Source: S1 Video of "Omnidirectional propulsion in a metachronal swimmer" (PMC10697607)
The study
The authors film freely swimming comb jellies (Bolinopsis vitrea, a lobate ctenophore, collected in Bermuda) with high-speed cameras and build a reduced-order mathematical model of the animal to study how it manoeuvres. The animal swims with eight rows of paddles (ctenes, bundles of millimetre-scale cilia) placed around a roughly spheroidal body.

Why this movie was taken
It sets a real rowing animal beside its simplified model. Left: a living, untreated animal in side view, in greyscale with the surroundings cut away; no fluorescent marker. Right: the model, a computer-drawn grey spheroid. Red dots mark the ctene positions, where the modelled forces are applied; the green shapes appear to be the flat plates that stand for ctenes (the colour is not explained in the text). Mean body length in the study is 7.8 mm and mean ctene length 0.5 mm. No scale bar or clock is printed, and the playback speed and frame interval are not stated.

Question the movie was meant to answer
How do the ctenes move along the rows of the real animal, and how does the motion of the model's plates compare?

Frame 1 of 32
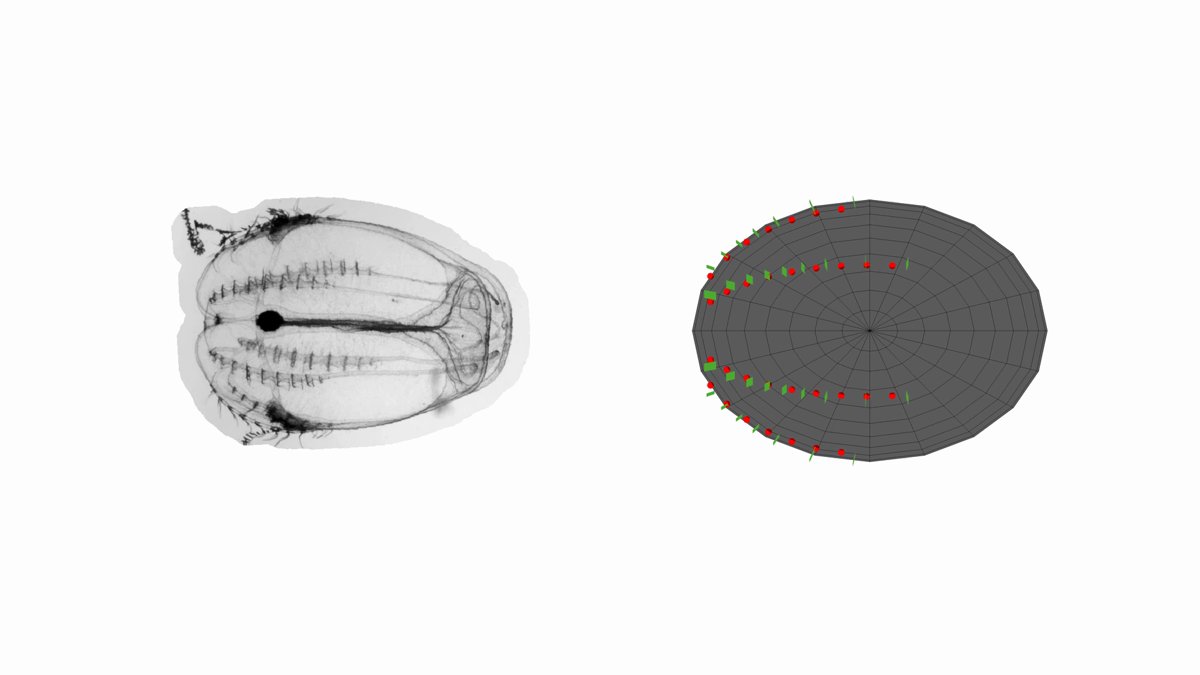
The animal is a transparent ctenophore that rows with cilia. Each ctene is a plate of thousands of long cilia beating as one paddle. The apical organ, probably the small dark spot in the notch between the rows, senses gravity and sets the beat: its four balancer groups act as pacemakers whose beats start waves in the ciliated grooves (PMC12912722). From other work on lobates, each beat passes from ctene to ctene away from the apical organ toward the mouth. The power stroke sweeps the opposite way, so the animal usually swims mouth-first. Neighbours therefore beat slightly out of phase, in a metachronal wave.

The mouth and small lobes lie opposite the apical organ, joined to it by the dark axial pharynx, which ends in a dense mass that is probably food in the gut. Tentacles with side branches leave the two dark tentacle bulbs, suggesting a young animal. The comb rows cover only the aboral half, and thin canals continue beyond them toward the mouth.

The row at the body's edge beside the lower tentacle bulb shows its ctenes in profile: those near the aboral end stand out from the body, while the next ones toward the mouth lean more and more mouthward. That is a phase gradient, but one frame cannot show its direction of travel. The model reduces ctenes to flat plates standing off the body, each displaced by a different amount from its base, nine in each central row and seven in each edge row. The coming frames test whether both pass a wave along each row.

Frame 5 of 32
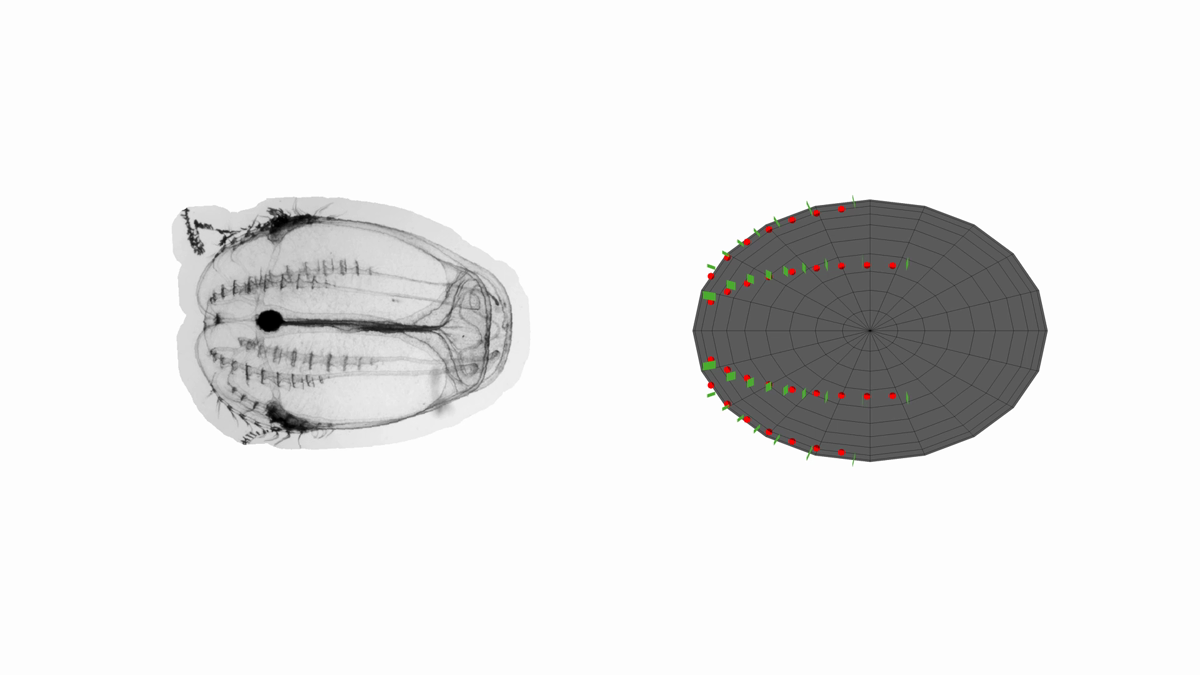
The real ctenes move only slightly and the body does not visibly advance. In the row seen in profile beside the lower tentacle bulb, ctenes that already stand out from the body tip a few degrees aborally, the direction of a power stroke. This interval is therefore probably a small fraction of a beat, with playback slowed; it does not show that the cilia have stopped.

The model reveals the stroke more clearly. In each central row, the second plate from the oral end sweeps toward the aboral pole, a larger shift than any other plate makes. Several plates further aboral creep slightly the other way. This fits a fast power stroke pushing water aborally and a slow recovery, the time asymmetry that helps a cilium give net thrust.

The nearest aboral neighbour of the sweeping plate has already moved aborally of its base, while the last oral plate is still displaced toward the mouth. If it strokes next, the wave travels toward the mouth against the power stroke (antiplectic), spreading neighbours apart as each strokes. Mirrored rows move together, as straight swimming would need. The living wave's direction remains untested.

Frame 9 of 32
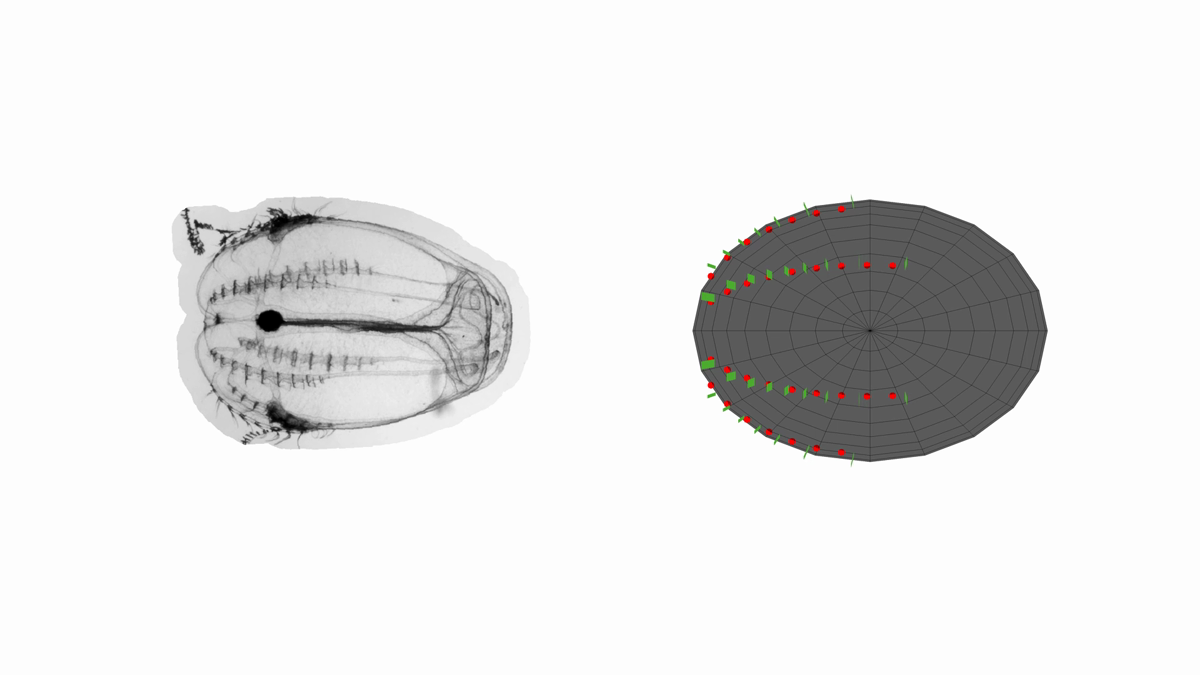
The model's power stroke carries on. In each central row the second plate from the oral end keeps moving aborally, in a smaller step than before, as a stroke past its midpoint would. The last oral plate has begun to move back toward the aboral pole from its mouthward position, probably starting its own stroke, and the most aboral plate edges the same way. Several mid-row plates creep orally, which fits recovery. One plate slowing as its oral neighbour starts gives some support to a wave travelling toward the mouth, but the last plate still has to complete its sweep. The mirrored rows match, so the modelled thrust should stay balanced across the midline.

The living animal is also within a small part of its beat. In the profile row, the ctenes that stand out from the body tip a few degrees further aborally, while those further toward the mouth stay leaning mouthward. The stroke direction is thus visible in single ctenes, but it has not yet been handed to a neighbour, so the direction of the living wave stays open.

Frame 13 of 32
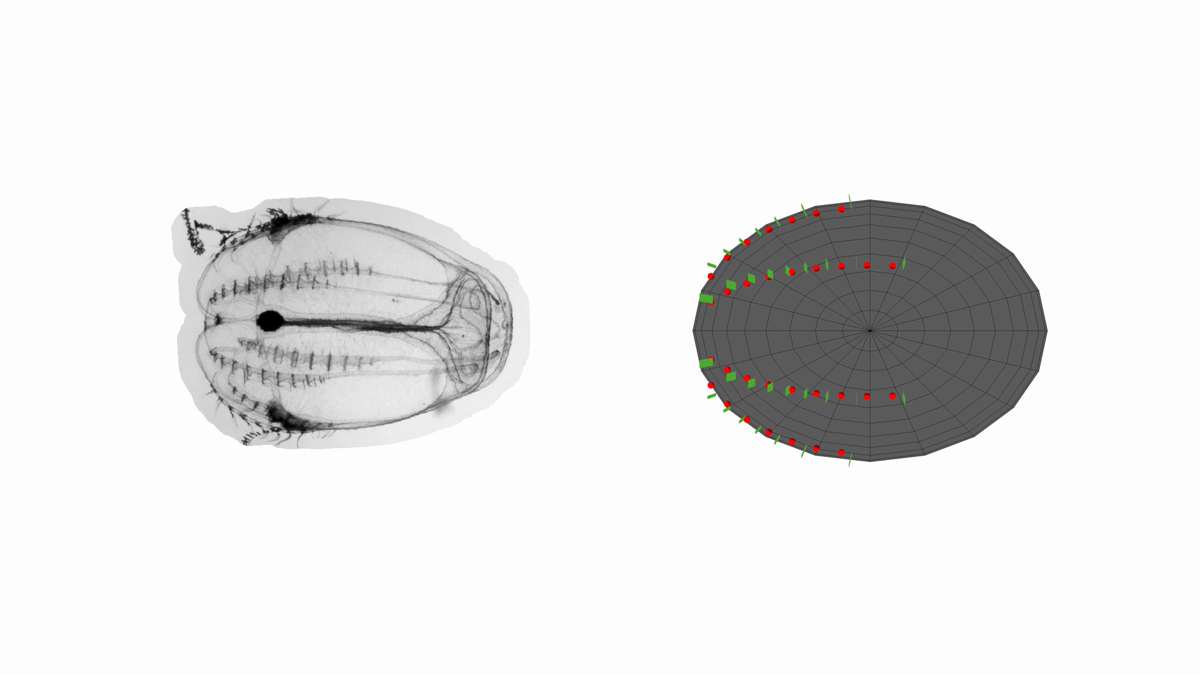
The model's two oral plates are at successive stages of the same stroke. In each central row the second plate from the oral end still drifts aborally, more slowly now as its power stroke ends, while the last plate leaves its mouthward position and moves aborally by a similar small step. The end plates of the rows at the body's edge do the same. The most aboral plate also moves slightly aborally while some mid-row plates creep orally, so both ends of a row may be near the same phase, with recovering plates between them. Mouthward travel is probable, since the stroke appears to be passing from the eighth ctene to the ninth.

In the living animal, the outstanding ctenes of the profile row swing slightly further aborally, toward standing upright on the body surface. Their oral neighbours still lean mouthward, as if waiting their turn.

One caution: the cut-out may have been aligned to the body, so its lack of advance says little about swimming or elapsed time.

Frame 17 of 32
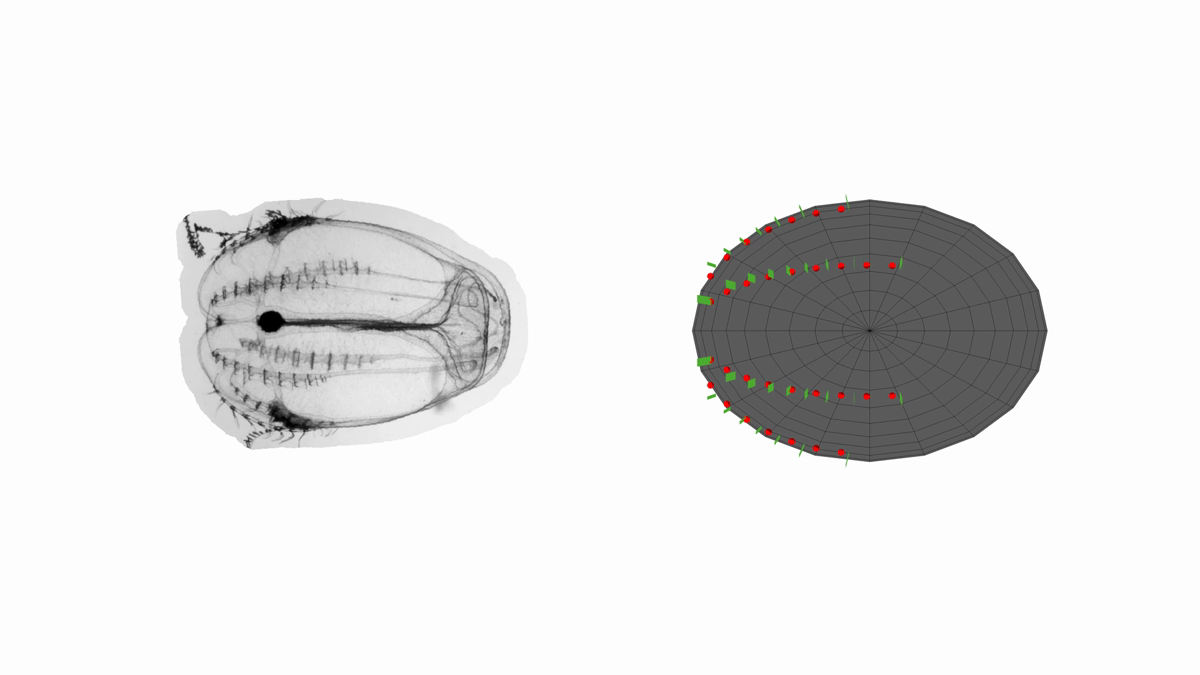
The model's ctenes at the oral ends of the rows move further into their power stroke. The last plate of each central row, and its counterpart at the body's edge, moves a little further aborally, and the most aboral plate of each central row moves by the same amount. The plate next to the oral end makes a small further aboral step near the close of its stroke, and the recovering plates between barely move. Matching movement at both ends suggests that about one wavelength spans a row. Mirrored plates stay matched, keeping modelled thrust symmetric.

In the living animal, one ctene of the profile row is nearly upright on the body surface, and the next one toward the mouth is now also swinging aborally, though it still leans mouthward. The aboral ctene is therefore ahead of its oral neighbour, the first hint that the living wave also runs mouthward. The tentacle near the apical pole keeps its shape. The whole body looks about 1% smaller along both axes, more likely a change of viewing distance or scaling than a contraction.

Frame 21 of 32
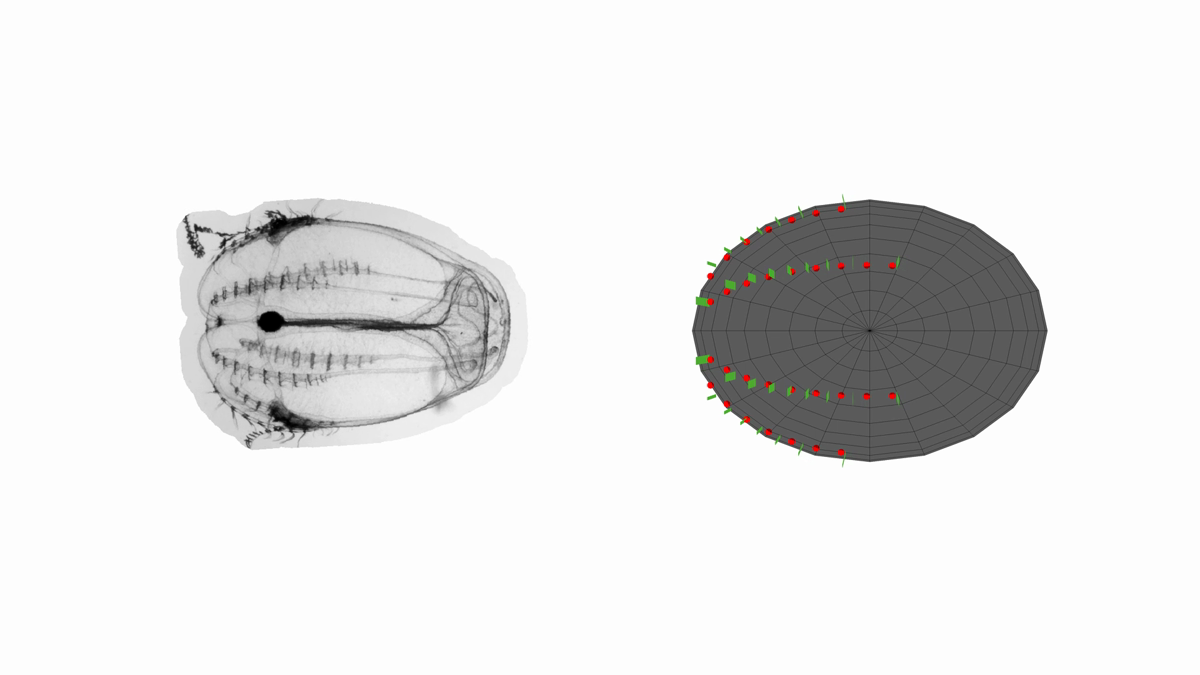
The model's end plates are moving further into their power stroke. The last plate toward the mouth moves aborally again in both central rows and in the rows at the body's edge, and this is the clearest movement in the model over this interval. Its step is larger than in each earlier interval, so the plate is speeding up, while its aboral neighbour is slowing at the end of its own stroke. That is the handover expected if the wave runs toward the mouth. The most aboral plate of each central row moves slightly the same way while the mid-row plates hardly move, so the two ends of a row still look close in phase. Mirrored plates still match, which keeps the modelled thrust balanced.

In the living animal's profile row, two neighbouring ctenes keep swinging aborally. The aboral one is close to upright, the next still leans mouthward, and the one beyond that still lies along the body. Each ctene is behind the one nearer the apical organ, which fits a mouthward wave, though no stroke has yet been completed.

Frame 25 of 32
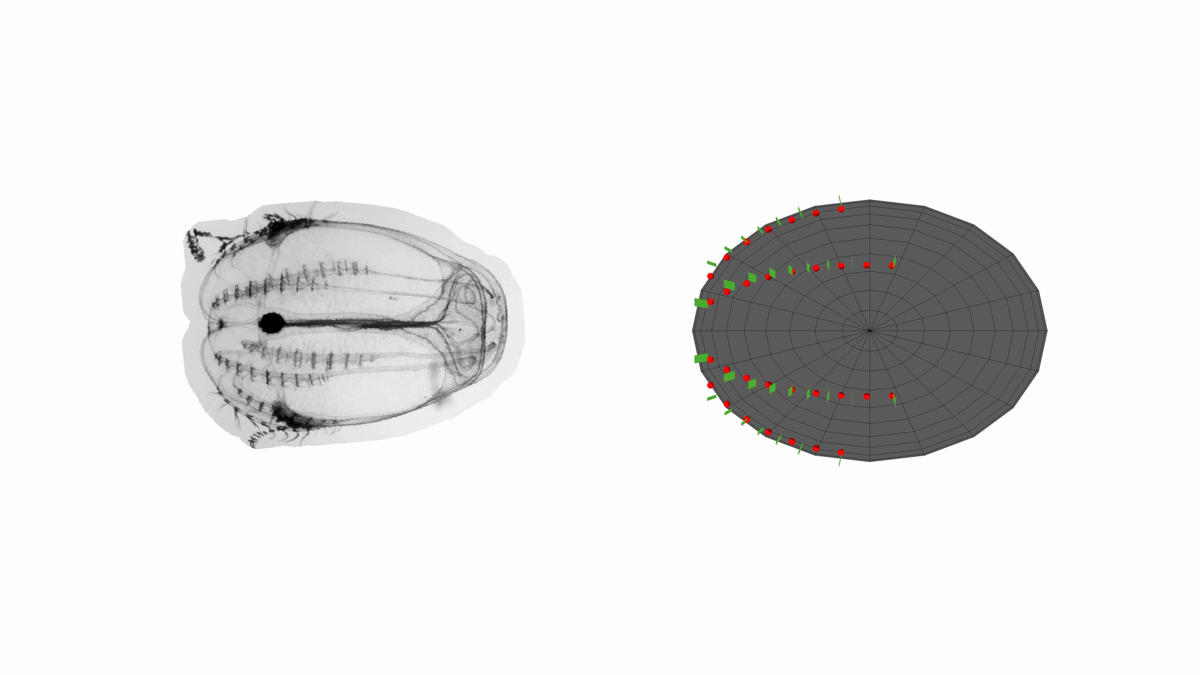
The model hands the power stroke from one plate to the next. The last plate toward the mouth has moved aborally again in both central rows and in the rows at the body's edge, and now stands almost over its base, in mid-stroke. Its aboral neighbour, which was in mid-stroke at the start, has all but stopped at the aboral end of its travel. Since frame 1 the stroke has thus moved on by about one ctene, toward the mouth. The small steps reflect slowed playback: the eighth plate slowed and the ninth sped up smoothly, with no jump. The most aboral plate edges the same way, and those between hardly move. Mirrored plates still match.

The living row seen in profile has advanced similarly. One ctene has swung about 40° aborally since frame 1 and now stands upright; its oral neighbour has swung about 35° but still leans mouthward, and the next has hardly moved. The body and its cut-out margin look slightly smaller together, so this is probably a change of scale or viewing distance rather than muscle contraction.

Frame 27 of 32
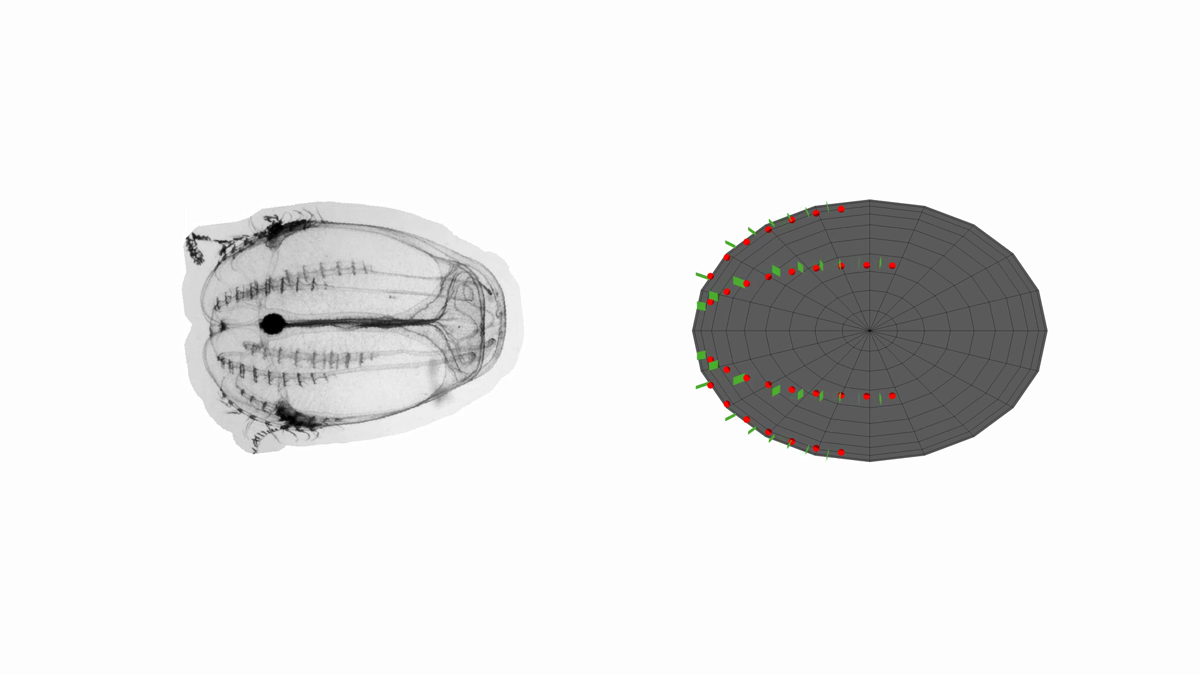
The living animal now shows the power stroke passing between single ctenes. In the row seen in profile beside the lower tentacle bulb, the ctene that leaned slightly mouthward sweeps past upright to point aborally. Its oral neighbour rises from lying along the body to nearly upright, and the next one toward the mouth begins to lift. Each strokes aborally in turn, one ctene later toward the mouth: a living antiplectic wave. Ctenes that have finished lie close to the body, bent, as they recover.

The model's wave advances the same way. In each central row the last oral plate sweeps aborally past its base, while the second and then the third plate from the aboral pole make the same stroke. Oral to these, the mid-row plates move toward the mouth in recovery, and the fourth is ready to stroke next. Strokes pass from the first plate to the second and third, so the wave runs mouthward against the power stroke. Both ends stroke together, consistent with about one wavelength per row. The larger steps mean faster playback, since animal and model speed up together.

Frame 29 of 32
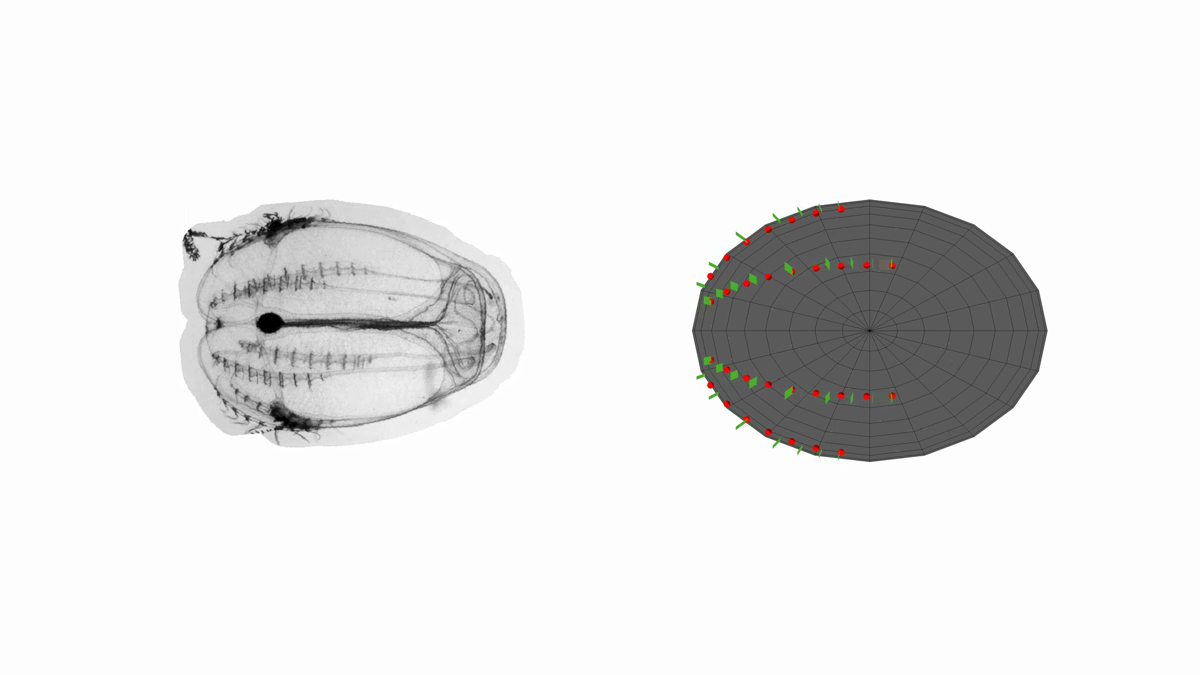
The metachronal wave in the model clearly passes from ctene to ctene. In each central row the fourth plate from the aboral pole sweeps aborally first. The fifth moves slightly further orally before making the same power stroke. The first two plates have meanwhile finished and are moving back in recovery, and the sixth and seventh move orally, cocked for their turn. The stroke thus travels mouthward while each plate pushes water aborally. The last oral plate is also returning from its stroke, in step with the first, as expected for about one wavelength per row. Mirrored rows still match, but the edge rows run about two ctenes behind the central rows.

The living animal does the same. In the profile row, one ctene finishes its sweep and points aborally, its oral neighbour swings from a mouthward lean through upright to an aboral lean, and ctenes beyond the tentacle bulb begin to lift. Those behind the stroke curl into hooks close to the body as they recover. In a row below the pharynx, crowding moves from mid-row to the oral end, again with the wave.

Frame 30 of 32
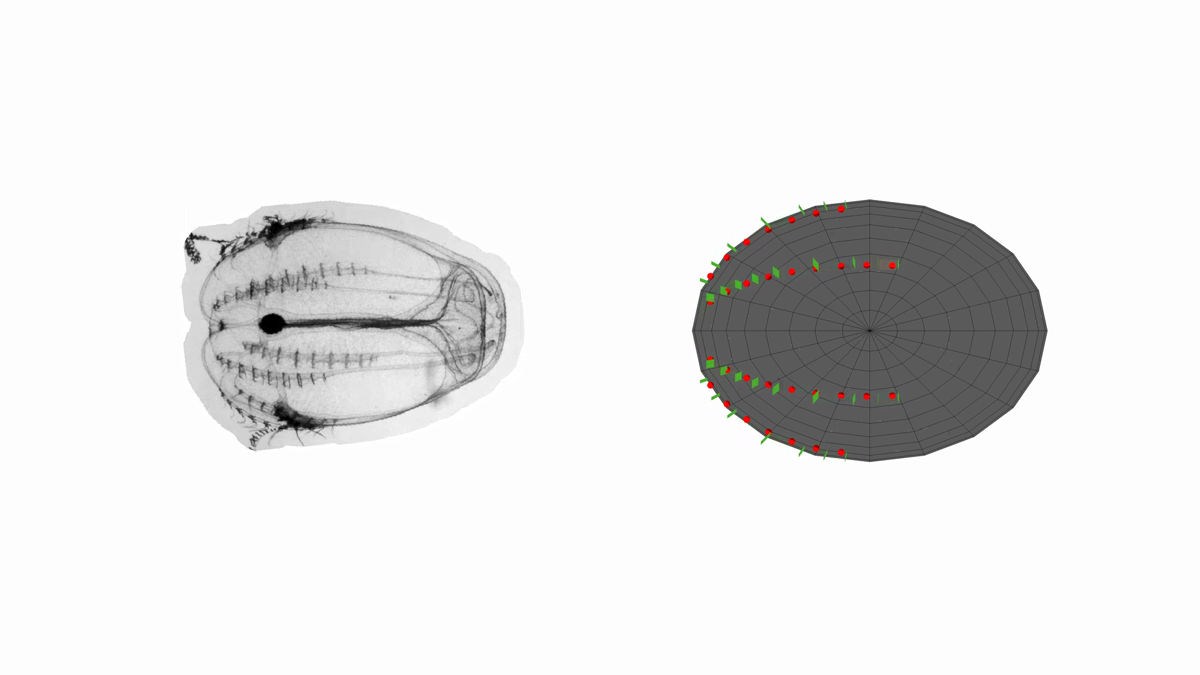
The model's metachronal wave moves on by about one ctene. In each central row, the fifth plate from the aboral pole finishes its power stroke on the aboral side of its base, while the sixth moves from its mouthward position to roughly over its base. The seventh is displaced orally, next in line, and the first four continue recovering. Only two plates per row make large sweeps, while most of the rest return in small steps. This fast stroke and slow recovery probably lets each plate push more water aborally than it drags back. Mirrored rows still match.

In the living animal's profile row the stroke has reached the ctenes beside and beyond the tentacle bulb. One beside the bulb swings from upright to an aboral lean, and the next toward the mouth rises toward upright. Those it has passed curl back along the body. In a row above the pharynx, the darkest, most crowded ctenes shift about one ctene toward the mouth, and crowding at the oral end of the row below loosens. All fit one mouthward wave.

